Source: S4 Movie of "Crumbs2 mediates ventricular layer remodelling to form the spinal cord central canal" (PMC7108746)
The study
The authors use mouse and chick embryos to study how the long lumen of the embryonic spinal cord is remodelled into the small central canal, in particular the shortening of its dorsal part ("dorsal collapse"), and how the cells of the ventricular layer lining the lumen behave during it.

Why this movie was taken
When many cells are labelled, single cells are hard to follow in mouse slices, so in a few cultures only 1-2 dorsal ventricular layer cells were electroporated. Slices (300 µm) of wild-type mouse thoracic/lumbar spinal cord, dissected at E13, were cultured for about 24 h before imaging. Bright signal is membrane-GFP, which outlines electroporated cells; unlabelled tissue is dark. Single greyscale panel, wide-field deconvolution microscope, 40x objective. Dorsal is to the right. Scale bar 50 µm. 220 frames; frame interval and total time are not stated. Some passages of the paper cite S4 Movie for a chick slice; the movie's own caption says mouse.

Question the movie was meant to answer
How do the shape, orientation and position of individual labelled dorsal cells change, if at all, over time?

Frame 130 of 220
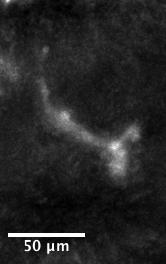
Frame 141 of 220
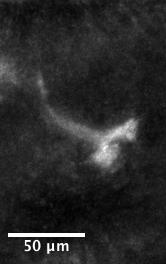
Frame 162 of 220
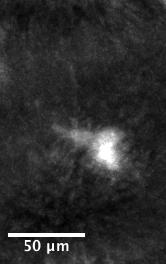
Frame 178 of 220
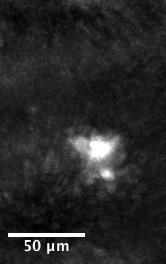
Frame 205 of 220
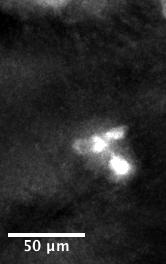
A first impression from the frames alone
One cell goes from a single leading-trailing axis to a compact, then multipolar form. Seen: a forked cell with a trailing process (130-141) draws its rear and dorsal branch into a bright compact mass (157-169). It then puts out a transverse extension from about 165 and a lasting dorsal spike from about 188-201, with little net movement of the bulk. Inference: this fits loss of one polarity axis and formation of new ones, perhaps after an attachment is released. It gives a direct answer on shape and orientation: the change includes a compact intermediate, not a simple rotation. The acquisition break between 178 and 179 weakens continuity of identity.

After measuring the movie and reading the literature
Cell draws in its tail, keeps dorsal branch
One labelled cell in a mouse spinal cord slice loses its long tail, briefly becomes a compact lump, and then sends out a spike in nearly the direction of its earlier branch, so it looks more like losing one arm than building a new axis.

First, what cannot be tested. There is no junction, centrosome or nuclear marker and no z data, so release of an attachment, loss of polarity and the number of cells stay open. Everything below is one cell.

As the spinal cord lumen shrinks, cells of its dorsal lining detach. The first reader saw a labelled cell pass from one leading-trailing axis, through a compact mass, to a multipolar form.

The change of shape is real. Over three thresholds the tail shortens from 57-69 µm (frames 128-132) to 20-25 µm (173-178) and stays short. The mask becomes compact, with solidity rising from about 0.6 to 0.8-0.85. The core moves only a few µm.

Is it withdrawal or tilt? The evidence is mixed. As the tail shortens, signal in its distal part falls, where foreshortening predicts a rise, and its width does not grow. But signal near the body rises, which tilt also predicts, and steady total signal fits both. I favour withdrawal without excluding tilt.

The phrase 'formation of new axes' does not hold. A dorsal branch is present before compaction at 30-55 degrees, and the late spike points at 50-60 degrees, for every threshold and both origins tried. The branch shortens, but whether it disappears depends on the measure: from a fixed point it is lost at 160-195 for most thresholds, from the moving core a stub often remains. The lower arm seems to grow from an existing lobe by eye, but its measured bearing is unstable. The clear lasting loss is the tail.

Two breaks weaken continuity: 178/179, across which the same three-part pattern persists, and 204/205, which was missed. Around the second, two bodies look separate before a bridge appears, so two cells or a division remain possible.

Of four other movies, one chick cell in S3 reaches, withdraws and rounds while keeping its protrusions. In mouse movie S1 a cell rounds and then fragments, a warning about stress. None shows a branch returning after compaction.

The paper cites S4 for reorientation before delamination in three cells, and Fig 3B plots a chick cell that reaches and rounds. S12 Fig is fixed tissue. Cortical multipolar cells that extend and retract processes and later reorient are known, as is apical process retraction on delamination.

My conclusion, about 50%: a detaching cell draws in one process and keeps its dorsal bearing. What is left as new is small: one branch, in one cell, returning near its earlier direction.

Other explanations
1. Tilt or focus change of the same cell, about 22%. For: wide-field; texture changes around f150-179; mouse cells move in and out of focus; steady total signal and rising near-body signal both fit. Against: distal tail signal falls rather than rises, width at a fixed column stays 10-13 µm to f164. 
2. Two cells overlapping, or a division, about 15%. For: 1-2 cells electroporated; two bodies look separate at f202-210. Against: a sinuous bridge joins them at f212-220. No nuclear marker, so open. 
3. Stressed or dying cell, about 10%. For: S1 mouse cell withdraws, rounds (aspect 3.2 to 1.2) and fragments with a condensed nucleus. Against: here the mass is irregular and carries a growing spike to the end. 
4. A different cell entering at 178/179, about 3%. Against: the same three-part pattern sits in place on both sides.

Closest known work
Nearest opened: PMC7108746 (source; keyword passages and figures). Same: dorsal reaching, delamination, and in Fig 3B a rounded cell. Different: S4's compact phase and return of the branch are not described in the passages read. 
PMC4231986 (opened, keyword passages): review stating that cortical multipolar cells extend and retract processes in different directions, move erratically, then reorient. Same kind of behaviour, other region. 
PMC7892903 (opened, keyword passages): review of cortical delamination with apical process retraction; no spinal dorsal collapse in the passages read. 
PMC6956438 (opened, one passage): spinal ventricular layer attrition with reduced proliferation but not apoptosis; no live imaging in that passage. 
PMC5653239 (abstract opening only): junction disassembly and actomyosin abscission in neuroepithelial delamination. 
Left as new: only the return of a dorsal branch near its earlier bearing after a compact phase, in one cell.

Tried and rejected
Total signal as a tilt test: not decisive. Cross-section signal along the tail as a tilt test: mixed, distal fall against foreshortening, near-body rise compatible with it. Tail-tip distance from column maxima: noisy after f150, slope (-0.61 µm/frame) not used. Threshold 25 for arm lengths: unstable. Lower-arm bearing: depends on core and threshold. Long-gap background registration: correlations 0.35-0.86 with implausible shifts, so no drift correction. Masks at f117-121 and f145 merged with neighbouring signal. Speeds not given, frame interval unknown.

